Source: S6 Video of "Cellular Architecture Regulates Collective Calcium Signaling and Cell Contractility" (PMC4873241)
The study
The authors grow human umbilical vein endothelial cells (HUVEC) as individual cells, monolayers, self-assembled capillary-like networks or micropatterned networks, add histamine, and test with imaging, a gap junction blocker and a computational model whether the arrangement of the cells matters for calcium signalling and cell mechanics.

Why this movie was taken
It belongs to the part on cell mechanics in capillary-like networks, which form when HUVEC are seeded on Matrigel. The cells were treated with 5 μM histamine. Nuclei were stained with Hoechst 33342 (shown here in greyscale, bright on black) so that their positions could be analysed by particle image velocimetry; cell bodies and calcium are not labelled. Single panel, no printed clock or scale bar. Field of view 935 by 698 μm. The caption gives a duration of 250 seconds and "5 frame/second"; as the file has 50 frames, one frame every 5 s is likely but not certain. The exact moment of histamine addition is not stated.

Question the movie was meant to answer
Do the positions of the nuclei in a capillary-like network change during histamine treatment, and if so, where, in which direction and by how much?

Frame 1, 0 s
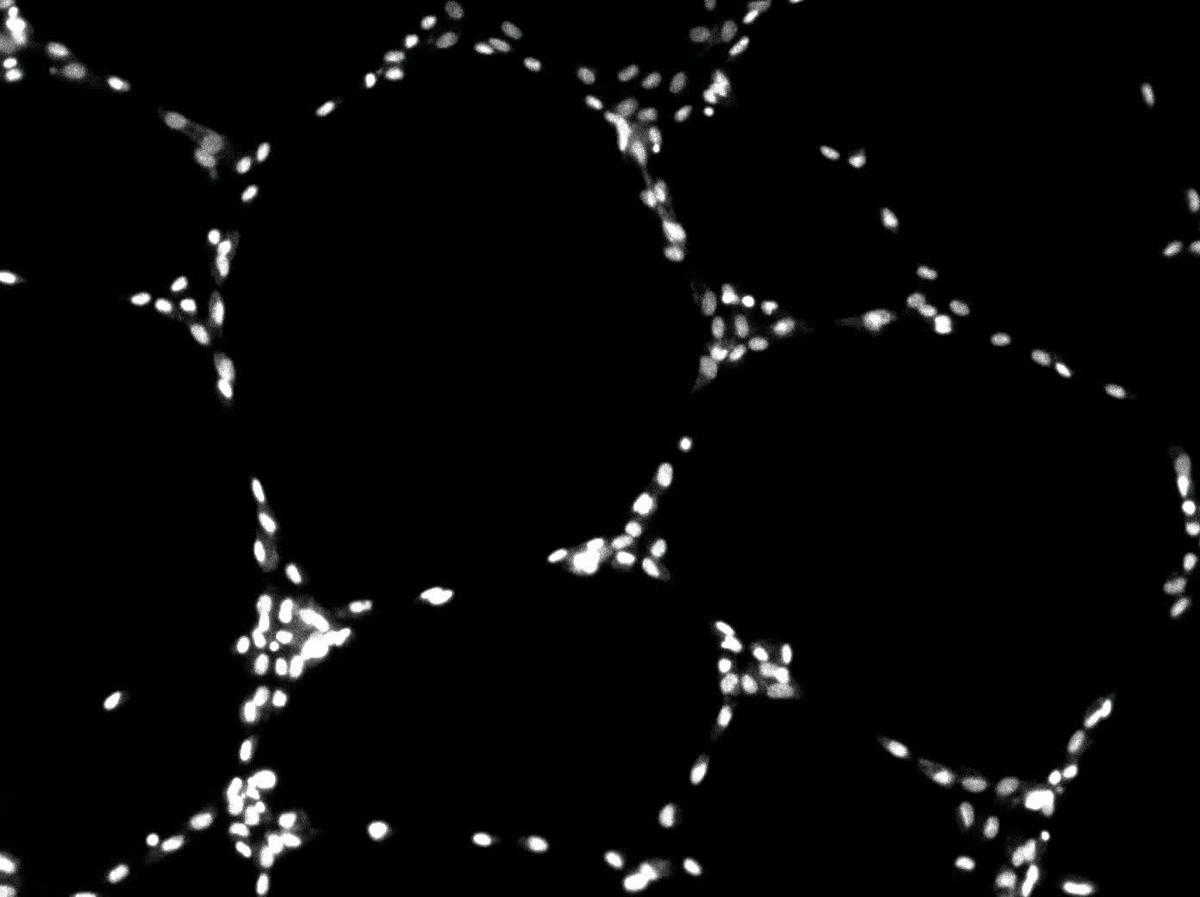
The endothelial cells have assembled on Matrigel into a capillary-like network: cords meet at multicellular nodes and enclose meshes several hundred micrometres wide that are almost free of nuclei. Along the cords the nuclei lie nearly single file, many elongated along the cord axis, which suggests stretched cells under axial tension. At the nodes a dozen or more nuclei crowd and overlap, with more varied orientations. Hoechst marks the DNA, and a faint haze, probably weak cytoplasmic dye or autofluorescence, outlines parts of some cell bodies. The dark gaps between neighbouring nuclei are probably bridged by thin cell bodies too faint to see.

In other work, HUVEC remodel Matrigel into such networks by actomyosin contraction, with cells and gel moving together [PMC6834294], so a cord at rest probably balances actomyosin tension against junctions and matrix adhesions. In other endothelium, histamine acts through H1 receptors to raise calcium, which is needed for full RhoA activation and higher junctional tension [PMC6125323]. Each nucleus is anchored to its cell's cytoskeleton, so it can serve as a position marker: if contraction is uneven, nuclei should shift, perhaps along cords toward nodes.

The network is intact here. One frame cannot show whether histamine has already begun to act, so this arrangement is the reference for later displacement, not necessarily an unstimulated state.

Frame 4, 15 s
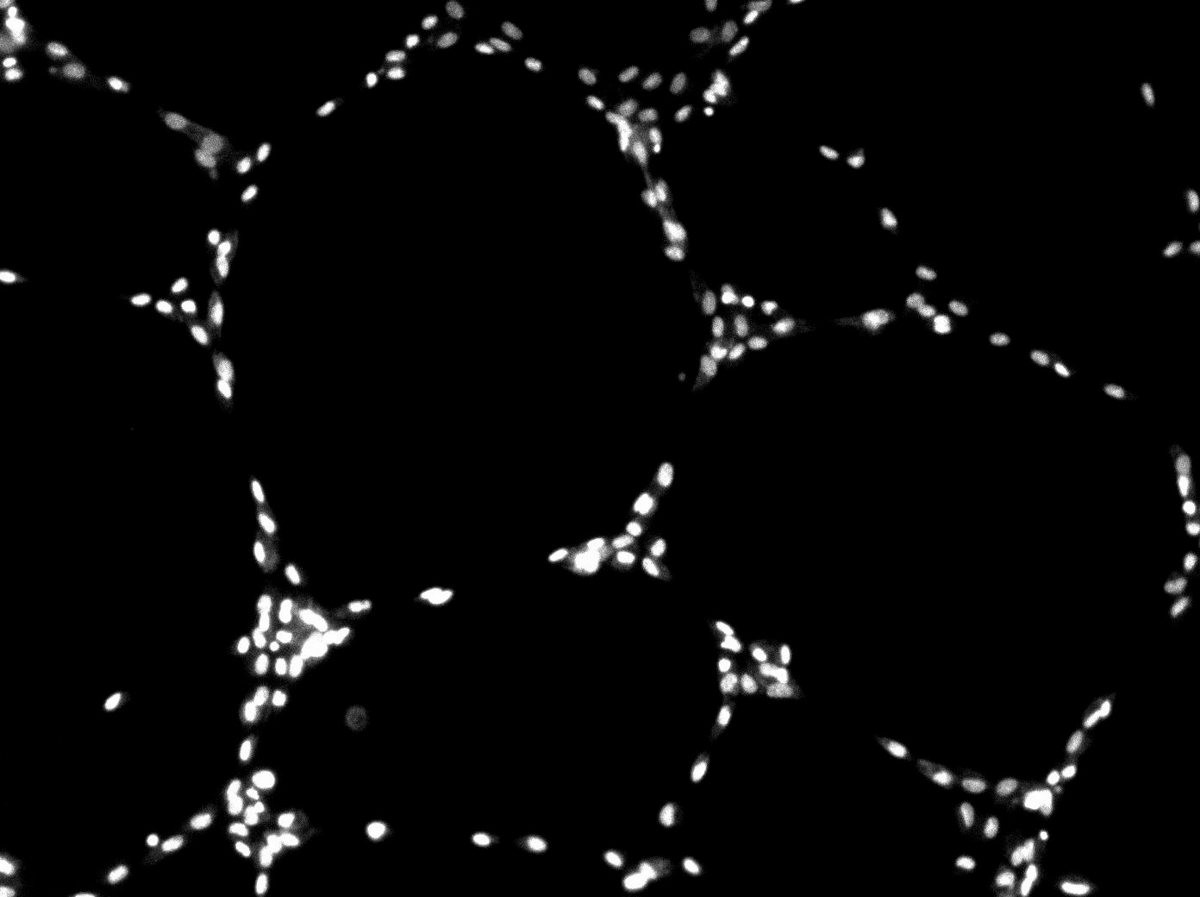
The endothelial network starts still and then begins to move: over the first 5 s the nuclei hold their positions, and between 5 and 15 s many step in directions that differ by region, averaging about half a micrometre and reaching 1.3 μm. Nuclei on the cord left of the top-centre node move toward that node, those on the thin branched cord move toward the triangular node, and the upper-left node moves down toward the large lower-left one. This staged start fits a stimulus that arrives in the first seconds and switches on tension, though flow could have pushed the cords as well.

One small, round, bright nucleus in the gap between two central nodes disappears within the first 5 s. It was probably a rounded or dying cell, loosely attached and washed off. Its neighbours do not recoil, so it was probably not a load-bearing link.

By 10 s a faint, out-of-focus ring appears in the lower central mesh and drifts roughly 20 μm in 5 s, and a smaller body drifts about 5 μm beside the triangular node. These are probably a floating cell and a fragment above the network. Their movement, and the lost nucleus, suggest flow in the medium, perhaps from adding histamine. Such drifting objects should not count as nuclear displacement.

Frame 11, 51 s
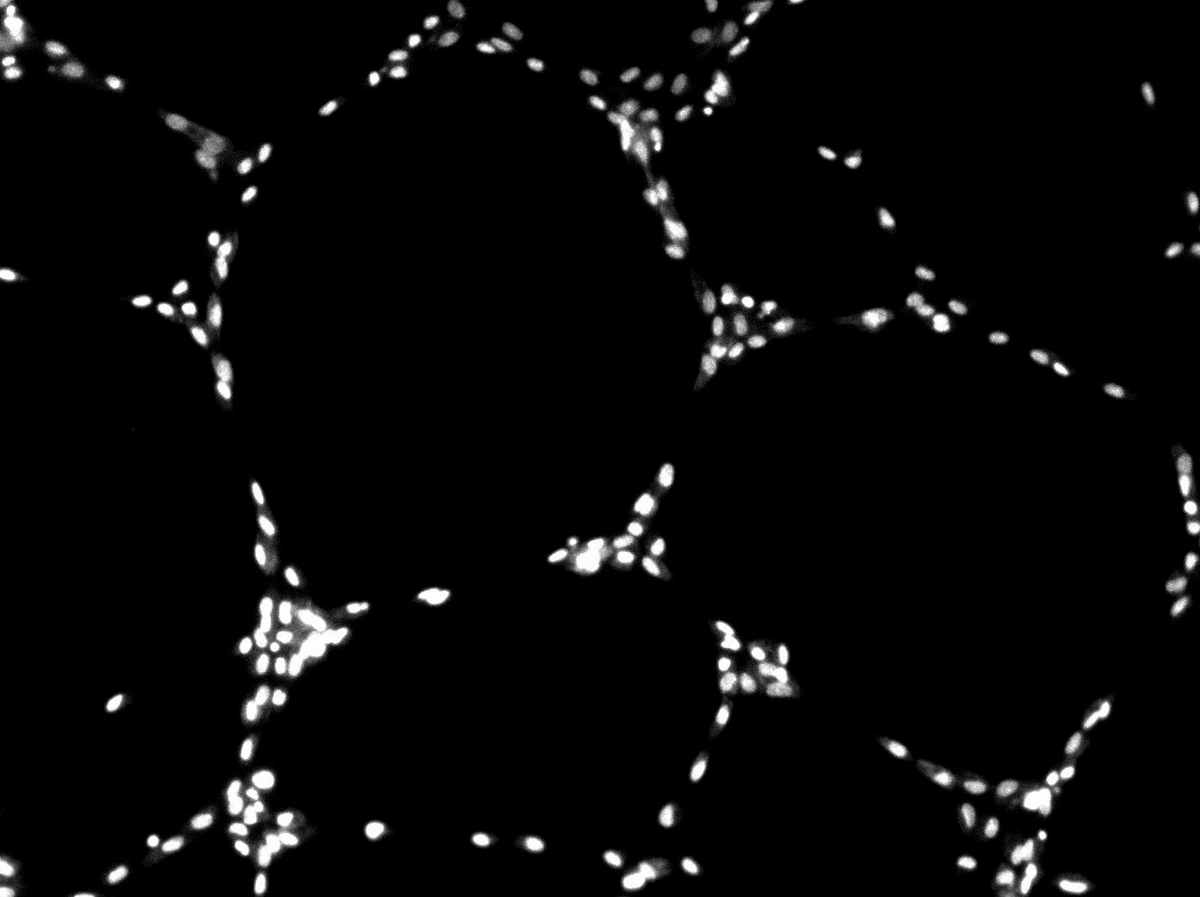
The network has begun a small, uneven shortening, probably as the cells raise their actomyosin tension. The quickest step comes just after 15 s, then the movement settles to a steady creep. Nuclei on the short cord above the large lower-left node and on the bridge beside it move about 1.5 to 2 μm toward it, and those on the cord left of the top-centre node and on the outer thin branched cord move 1 to 2.5 μm toward their nodes. These directions differ between regions, which a stage shift alone would not produce. Most crowded nodes hardly move, perhaps because pulls from several cords balance there, but the small upper-left node is carried as a group about 1.5 μm toward the large lower-left one, together with the cord above it. Histamine-driven myosin activation would fit, but ongoing network contraction without histamine could look the same.

The floating object crosses the mesh, sharpens into a compact nucleus and slows against the central node, still creeping at 51 s. That supports a loose cell or nuclear fragment sinking from the medium. The smaller body reaches the lower corner of the triangular node at about 26 s, and a body like it crosses that node in the same general direction between 41 and 51 s, so one residual flow probably carries both; neither movement is contraction.

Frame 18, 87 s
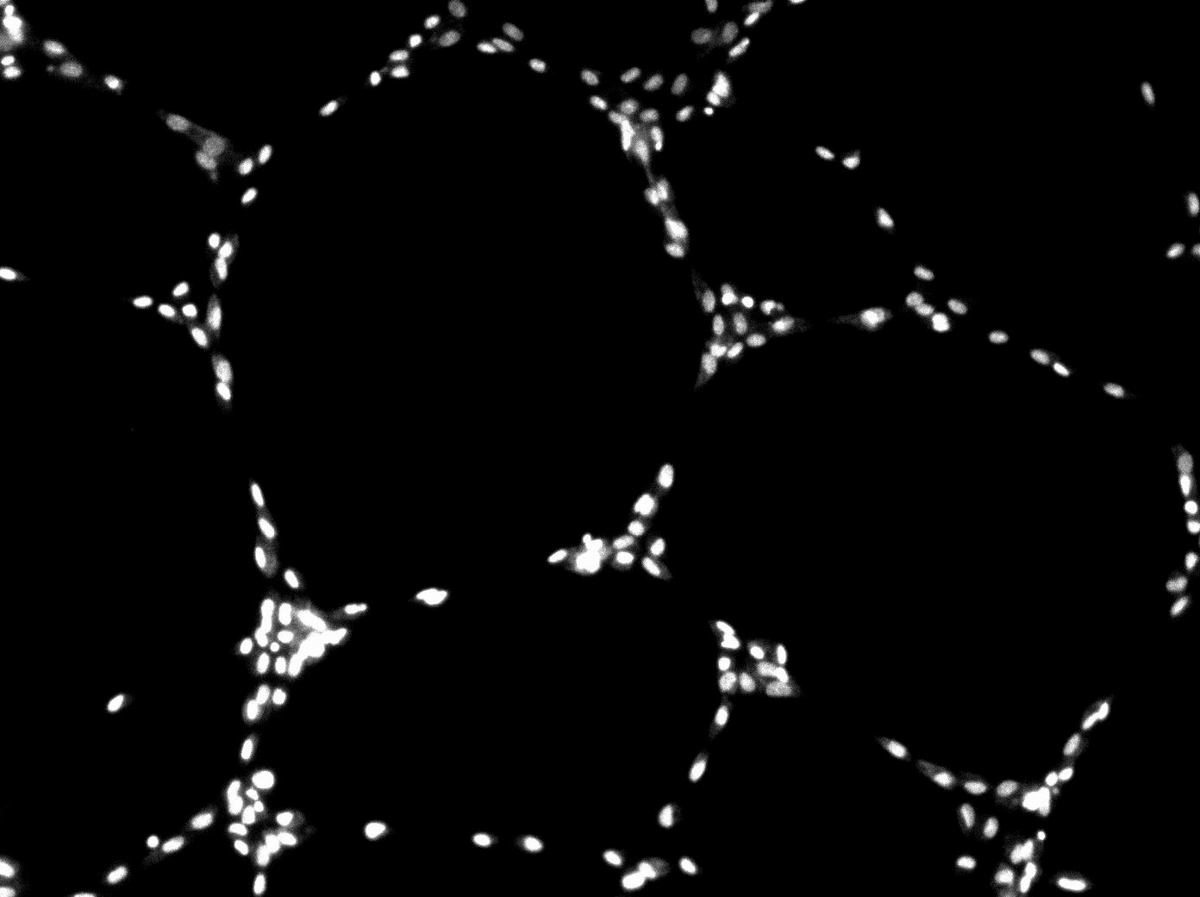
The endothelial network keeps shortening toward several of its nodes, in small amounts that add to the earlier drift. In the cord above the large lower-left node, the three nuclei nearest the node move about 2 μm toward it, while the farthest moves only about 0.7 μm, as do the nuclei across the long gap above. The gap therefore keeps its width, and the stretch falls within the cord, between its last two nuclei, probably because cells nearer the node contract more. Nuclei on the outer arm of the lower-right node and on the cord left of the top-centre node also step nodeward by about 1 to 2 μm; two nuclei in the bottom cord approach each other by about 2 μm, so shortening is not only at nodes. Most node cores stay nearly still.

The creep is gradual rather than a synchronized twitch, fitting sustained myosin tension, though whether histamine drives it remains unproven.

The loose small nucleus creeps about 10 μm along the central node between 51 and 71 s, slowing all the while, then stays put: probably weakly attached, not pulled by contraction. At the triangular node the smaller body, lost against a notched nucleus, comes into view on its other side by 87 s.

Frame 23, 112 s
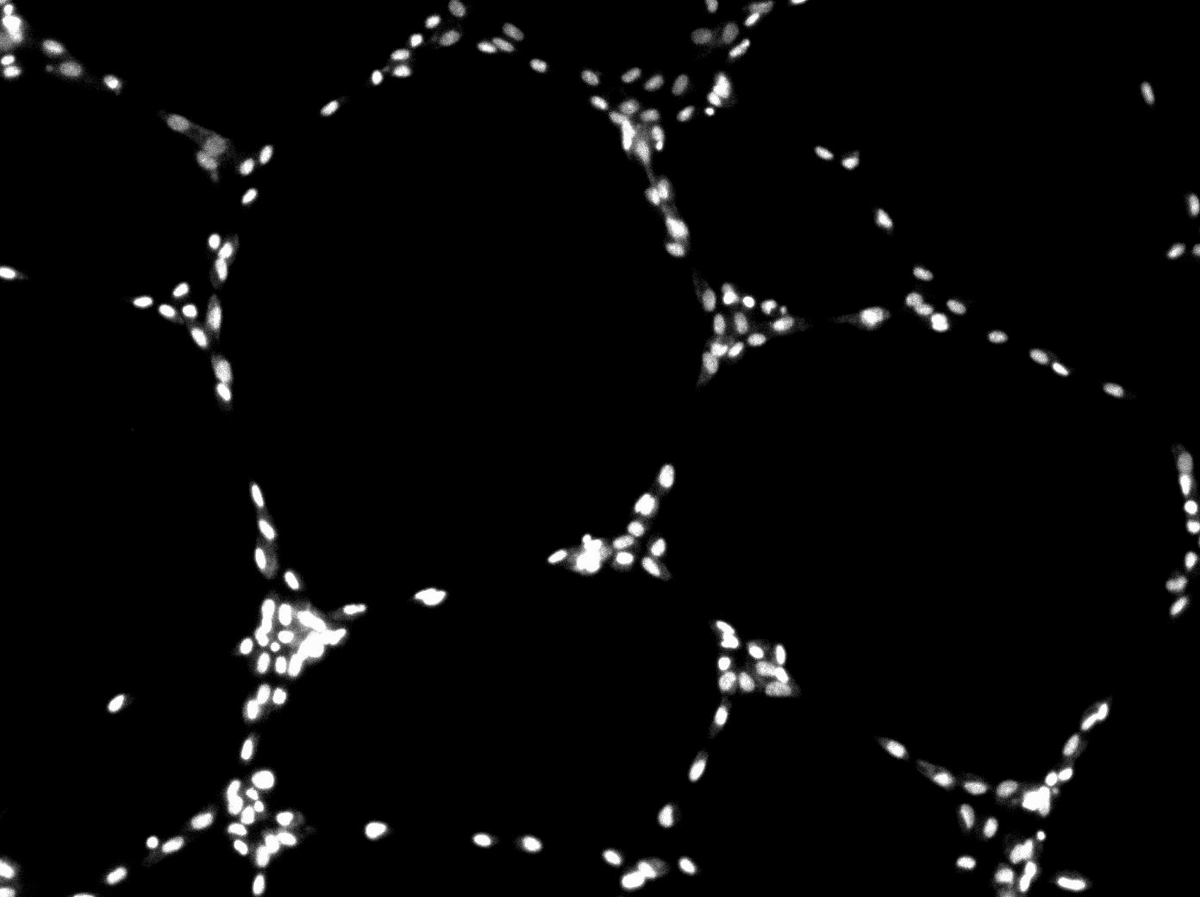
The endothelial network continues its slow, uneven shortening, at about 1 μm over this interval. The lone nucleus bridging the lower-left and central nodes moves toward the lower-left node, and nuclei in the thin branched cord shift about 0.5 to 1 μm toward the central triangular node. At that node's lower corner, the tapered cell also edges inward by more than 1 μm and its faint tail follows, probably as its trailing end is drawn in. Nuclei in the cord above the lower-left node move another 0.6 to 1.2 μm toward it, about the same rate as before, so that cord is still being pulled.

Sparse cords with few nuclei yield more than crowded nodes, perhaps because fewer cells and adhesions resist the pull. No cord visibly breaks, and histamine's contribution remains unproven.

At the triangular node the small body separates from the notched nucleus by about 3 μm along the node's edge, toward the outermost cell. Its neighbours do not move with it, so it is probably a fragment sliding over the cell surfaces rather than a nucleus pulled by contraction. The loose nucleus on the central node stays where it settled.

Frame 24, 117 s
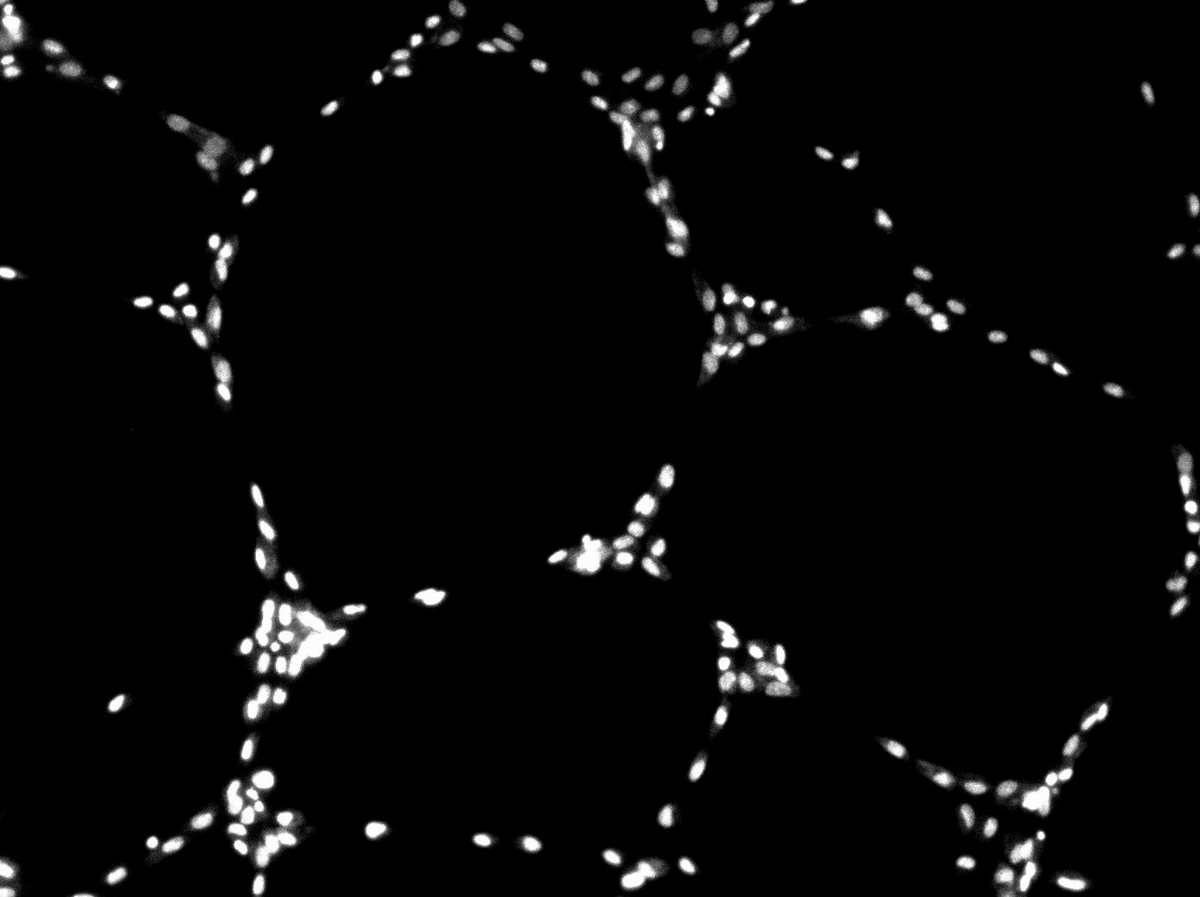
The network does not visibly move over these 5 s: nuclei in the thin branched cord, the central triangular node and the cord below it keep their positions and spacing. At the preceding rate a nucleus would shift only about 0.1 to 0.3 μm here, too little to resolve for any one nucleus. Slow creep could therefore be continuing, but a fast, synchronized twitch or an elastic recoil from a broken link would probably have shown. The tapered cell at the triangular node's lower corner also holds its shape.

The faint signal around the nuclei helps show how cells connect here. The node's outermost cell and the lone cell beside it taper toward each other across their gap, which supports a thin cellular bridge able to carry tension, though the contact itself is not resolved.

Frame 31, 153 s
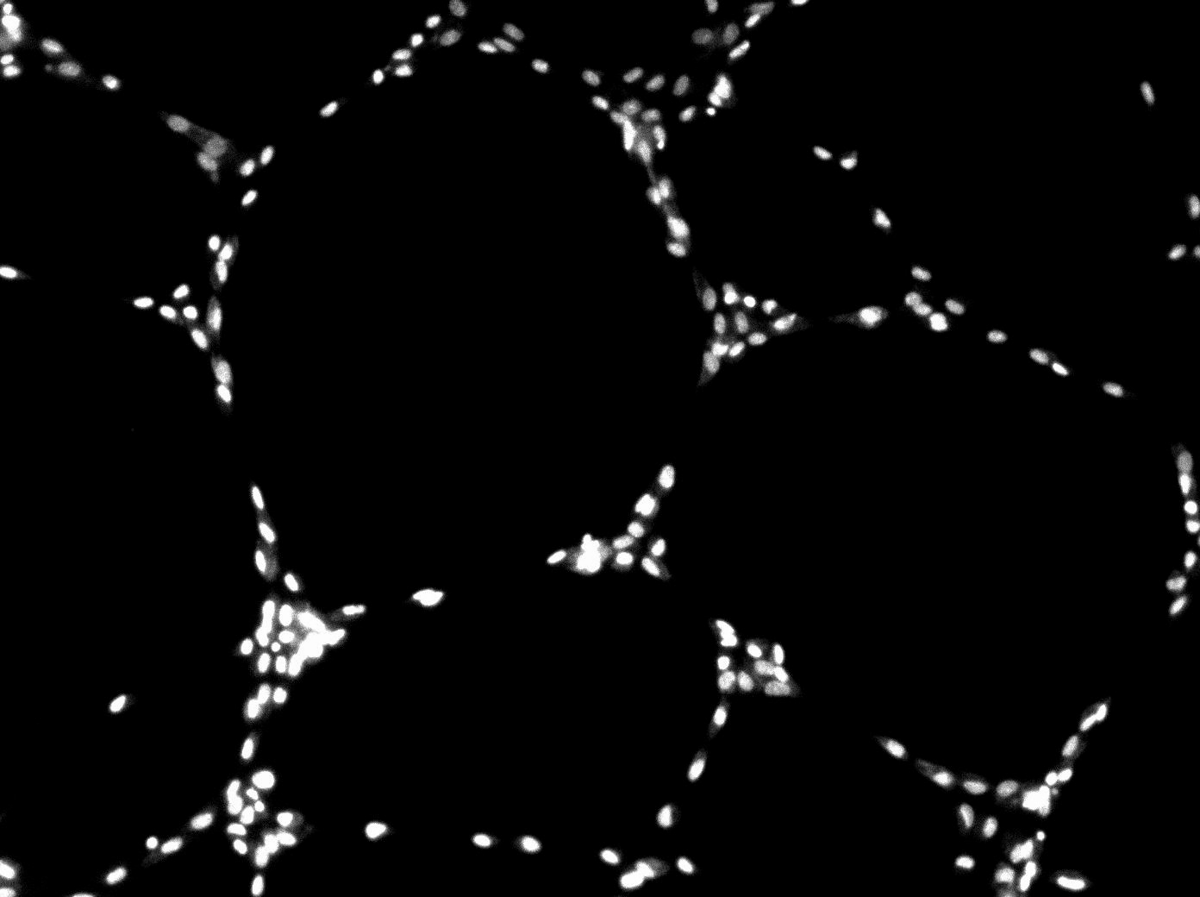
The endothelial network keeps tightening slowly, again by only about 1 to 2 μm, with no sudden contraction or recoil. The lone nucleus between the lower-left and central nodes creeps about 2 μm toward the lower-left node and keeps its notched outline and orientation, so its cell is probably carried along the bridge rather than turned or visibly squeezed.

Nuclei in the cord above the lower-left node also edge another 1.3 to 2.4 μm nodeward. Several nuclei in the outer thin branched cord shift about 1.5 μm, and those at one end of the bottom cord 1 to 2 μm, while most node cores keep their arrangement. This supports the view that sparse, slender links yield to myosin tension more than crowded nodes do.

The steps are small, but neighbouring nuclei move together in the direction they took before. That persistence is more informative than their size, though neither separates a histamine effect from ongoing network contraction.

The small body at the triangular node slides about 8 μm onto the outermost nucleus and briefly makes it look elongated. That is overlap, not a change in the nucleus.

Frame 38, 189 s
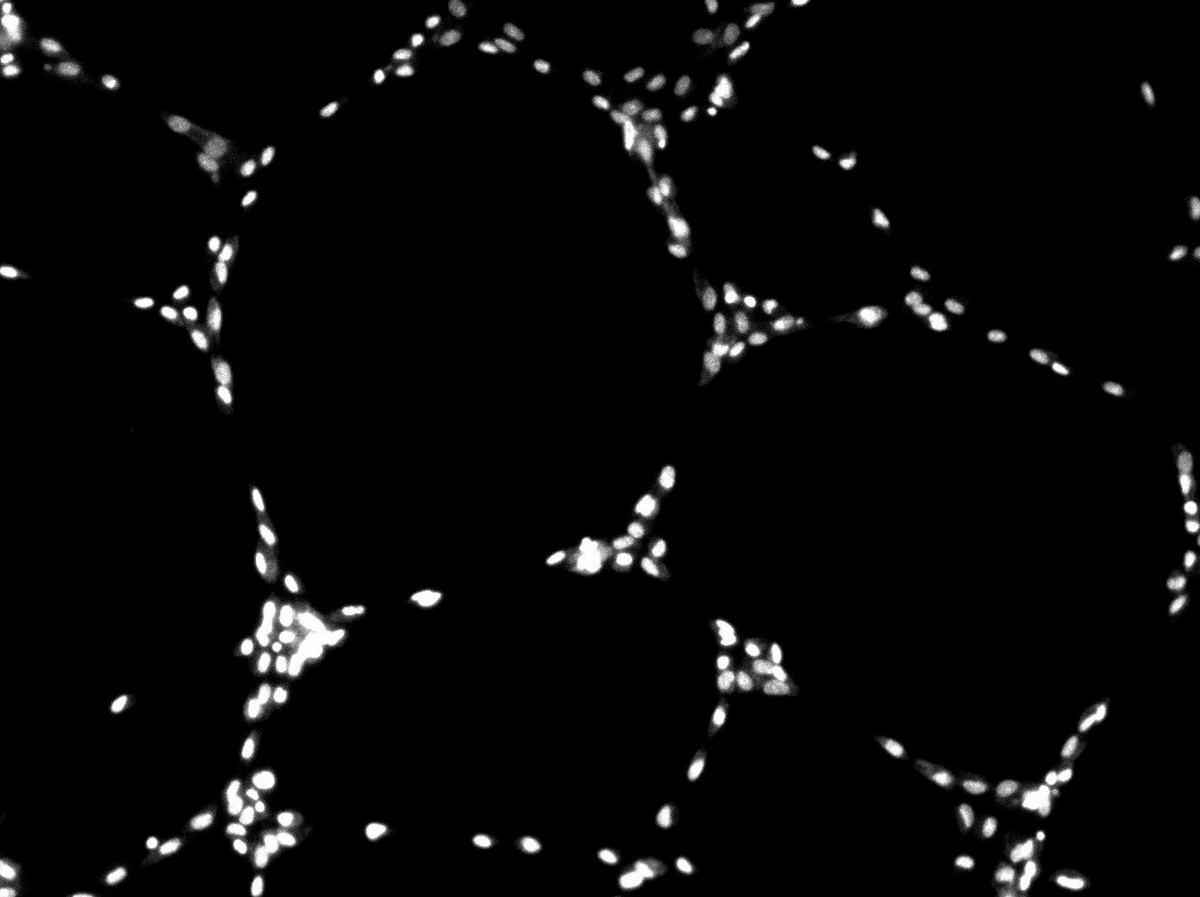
The endothelial network goes on shortening slowly and locally, by about 1 to 2 μm, with no sign of relaxation back toward its starting shape. Consecutive nuclei in the cord above the large lower-left node again move about 1 to 2 μm toward it, and the long gap above them widens by about 1 μm because the nuclei across it follow more slowly; the unlabelled cell bodies spanning it are probably being stretched. Nuclei on the outer arm of the thin branched cord drift about 1 μm toward the triangular node, those at its near end about half as far. In the compact node below the central one, nuclei on the outer side shift 1.5 to 2 μm inward while the opposite edge barely moves. Node cores are therefore not uniformly rigid and can tighten slightly too. Sustained myosin tension fits this better than a single twitch, but the cause remains unproven.

The small body at the triangular node slides off the outermost nucleus and by 168 to 173 s sits at that cell's tapered tip, about 7 μm farther along, where it stays. It has crossed the node from cell to cell, so it is probably a fragment moving over the surface. The neighbouring nuclei do not rearrange, so it does not indicate contraction or division.

